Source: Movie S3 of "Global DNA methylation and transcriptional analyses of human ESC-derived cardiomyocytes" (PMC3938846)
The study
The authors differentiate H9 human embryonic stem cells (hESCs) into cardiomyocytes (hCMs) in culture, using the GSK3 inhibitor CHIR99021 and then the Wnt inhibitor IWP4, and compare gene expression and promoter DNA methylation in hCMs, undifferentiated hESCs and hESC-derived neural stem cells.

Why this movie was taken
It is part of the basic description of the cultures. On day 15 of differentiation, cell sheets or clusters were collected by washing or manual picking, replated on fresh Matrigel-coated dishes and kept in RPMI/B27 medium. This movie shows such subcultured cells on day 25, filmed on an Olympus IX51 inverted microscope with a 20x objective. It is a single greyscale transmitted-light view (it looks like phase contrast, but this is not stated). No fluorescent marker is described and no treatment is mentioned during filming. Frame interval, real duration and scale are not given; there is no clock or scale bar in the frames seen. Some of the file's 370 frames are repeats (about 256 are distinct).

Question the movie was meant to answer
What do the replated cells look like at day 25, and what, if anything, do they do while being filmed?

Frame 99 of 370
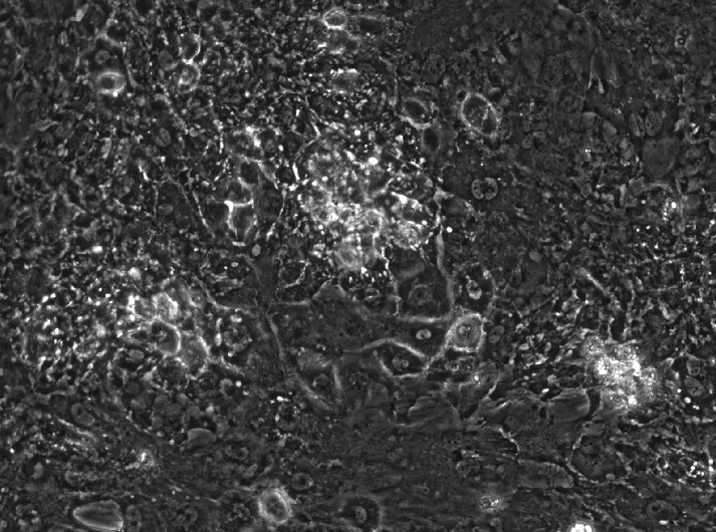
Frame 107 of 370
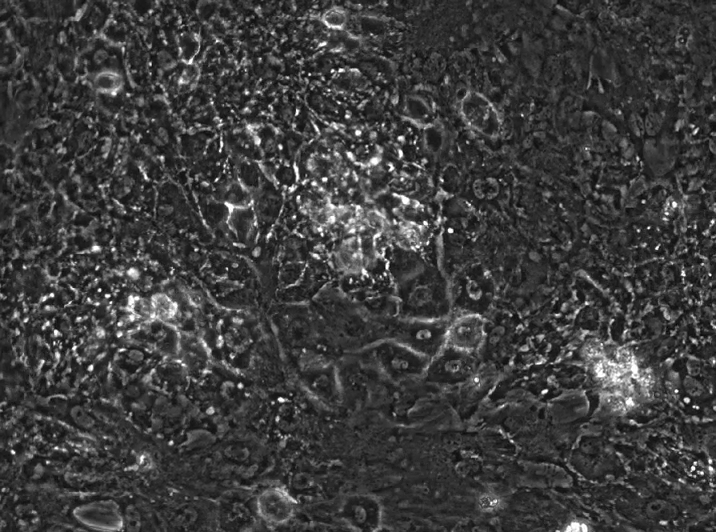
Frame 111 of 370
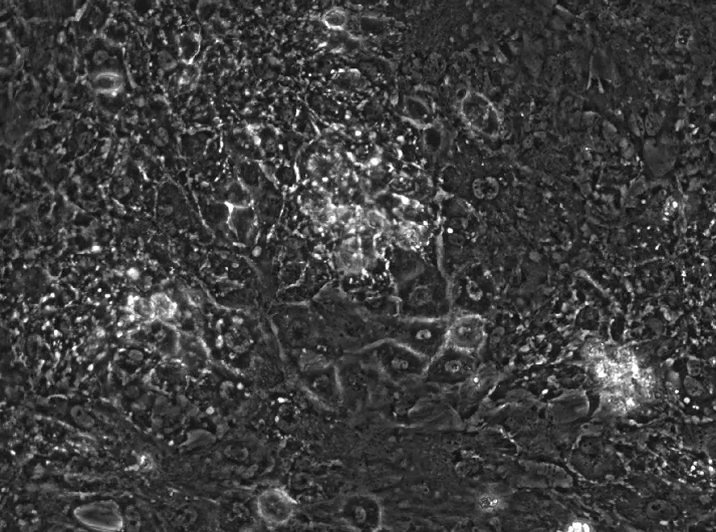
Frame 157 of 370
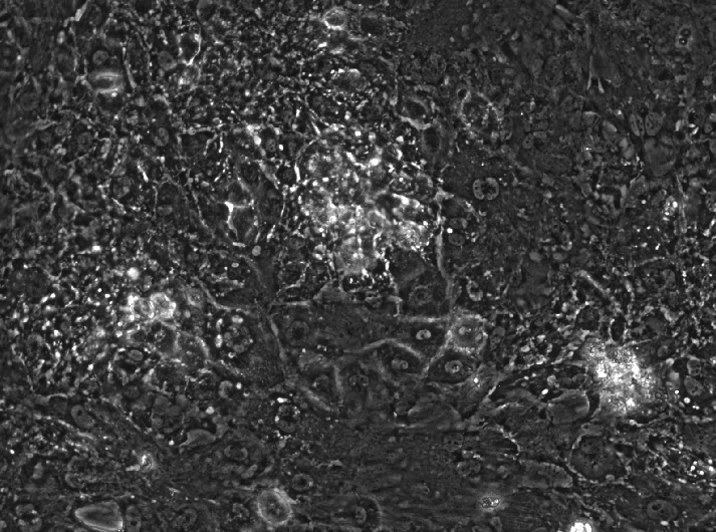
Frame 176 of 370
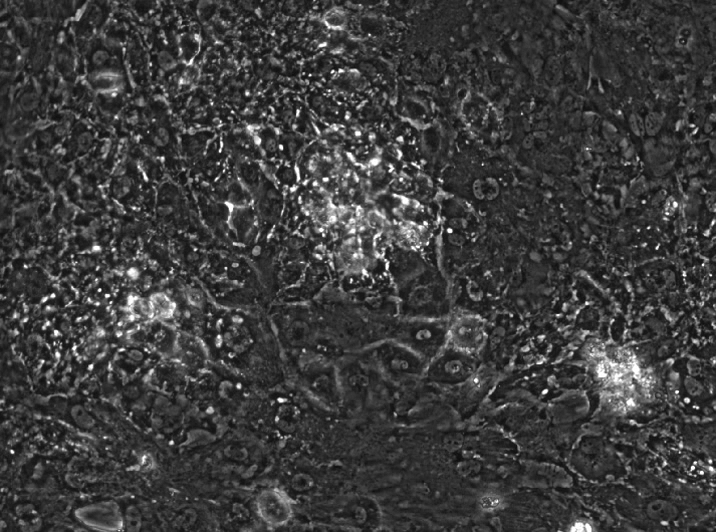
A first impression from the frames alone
Contraction starts nearly together but relaxation follows a fixed regional order. Seen: regions begin moving within a few frames of each other, yet the right-hand mound slips back about 26 frames after onset, the central mound follows and the lower-left mound is last. The order repeats in three beats. Established: electrical coupling can synchronise activation, while action potential length, calcium clearance and local stiffness affect relaxation. Inference: coupled regions may keep different repolarization or calcium clearance, perhaps because cardiac subtypes or maturity are mixed, or elastic load alone may set the order. If electrical, this would be a stable repolarization gradient in a small culture.

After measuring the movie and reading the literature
Heart-cell patches shorten in turn within each beat
In one field of stem-cell-derived heart cells, some patches shorten first and are later stretched while other patches are still shortened, in almost the same pattern on all three filmed beats; the cause was not measured.

The cause of what follows was not tested and cannot be from transmitted light: there is no voltage, calcium or force signal, and only one field with three beats.

The first reader saw the right, central and lower-left mounds slip back in a fixed order. For displacement this is partly right. The order holds in 3 of 3 beats at 80% and 50% of peak, but in 0 of 3 at 20%, and the steps are about one camera update.

Displacement, though, does not show which tissue is relaxing, because every patch is tied to its neighbours. I measured local strain, each beat against its own rest image, and checked it with landmark pairs. The right mound is extended in the plane during the beat, so its movement is probably imposed. The lower-left mound lies between an early and a late focus and is pulled one way, then the other. The central core shortens at once, releases at +27 frames, before its late neighbours, and is then stretched past rest.

Tiles fall into early, mid and late classes, the same on all three beats in 751 of 778. About nine in ten early tiles rebound past rest (195 of 215, 200 of 219, 201 of 223), against about four in ten mid tiles and almost no late ones. So contraction does not start nearly together. The early foci also differ among themselves in release, from about 11 to 31 frames, and some details depend on window size. Movie S2 shows repeatable patches in three of three views, with much less rebound; S1 is too coarse.

Could load alone do this? Simulated 2D sheets with one shared time course never came close (0 of 90), which favours staggered active tension. Against that, sheets with staggered timing did not fully match the movie either (0 of 60 for the number of rebounding tiles), and an extreme 1D viscous case came nearer. The latest bands may only be squeezed by their rebounding neighbours.

Is it a repolarization gradient? Onset predicts release better (rho 0.79-0.81) than duration does (0.32-0.51), but duration does contribute, so electrical differences remain possible.

None of the source paper's five figures, nor the passages read, reports this. The nearest paper opened, PMC7511828, already describes multi-site contraction, centre-first relaxation and possible passive stretch in hiPSC sheets. What is left is a measured case of a known kind.

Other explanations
1. Regional repolarization differences (the reader's preferred cause): about 25%, a possible cause inside the best explanation. For: H9-derived clusters hold regions of differing action potential duration (PMC4700458); excluding late bands, longer-lasting tiles do tend to release later (rho 0.32-0.39 at 40 px, 0.42-0.51 at 64 px). Against: onset time predicts release better (rho 0.79-0.81 on the same tiles), and mid tiles release later than early ones with slightly shorter durations (19-20 against 22-23 frames). Untested electrically.
2. Differences in calcium handling or contractile strength, with pre-stretch of weaker patches: about 40%, also inside the best explanation. For: various excitation-contraction intervals under orderly excitation in PMC7511828. Untested here.
3. Elastic load alone with one shared time course: below 5%. 0 of 30 2D runs gave any rebound.
4. Viscous recoil or substrate drag with one shared time course: about 12%. 0 of 60 2D runs matched, but 1D extremes came nearer and nonlinear tissue was not modelled.
5. Conduction delay across the field as main cause: about 5%. Separate foci start in the same camera update; time and length scales unknown.
6. Out-of-plane bulging read as strain: about 10% for single mounds, notably the right one; not testable from one focal plane.
7. Repeated frames: about 1% as cause. They limit timing to 3-4 frames but cannot reverse motion.

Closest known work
NEAREST: PMC7511828 (opened, passages read; its figure images not viewed). Same: in spontaneously beating hiPSC cardiomyocyte sheets contraction starts at several sites although excitation spreads one way; relaxation starts centrally and spreads outward; the authors suggest passive stretch of the centre and differing calcium handling. Differs: velocity vectors in uniform sheets of 44-70 days. Left as new here: strain counts showing beat-repeatable early and late patches and rebound past rest in one replated, clumped H9 culture at day 25.
PMC4700458 (opened, passages read): H9-derived clusters with regions of differing action potential duration (APD80 119 +/- 19 ms, two peaks in one cluster). Same line and regional differences; electrical and paced, no mechanics.
PMC10716988 (search opening only): early shortening then systolic rebound stretch in hearts with activation delay.
PMC13574337 (search opening only): heterogeneous sarcomere motion inside single hiPSC cardiomyocytes.

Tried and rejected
Mound displacement as a measure of local relaxation: rejected; the right mound extends and the lower-left reverses in 3 of 3 beats. Shared-timing elastic load: rejected, 0 of 30 2D runs. Reference carry-over: rejected with a reference per beat. Window choice: classes survive a 64 px window, but the number of foci and the left focus's release time do not. My first onset-release rho of 0.92 was inflated by late bands; without them it is 0.79-0.81. Conversion to seconds or micrometres: not possible, no clock or scale. S1: motion too small.

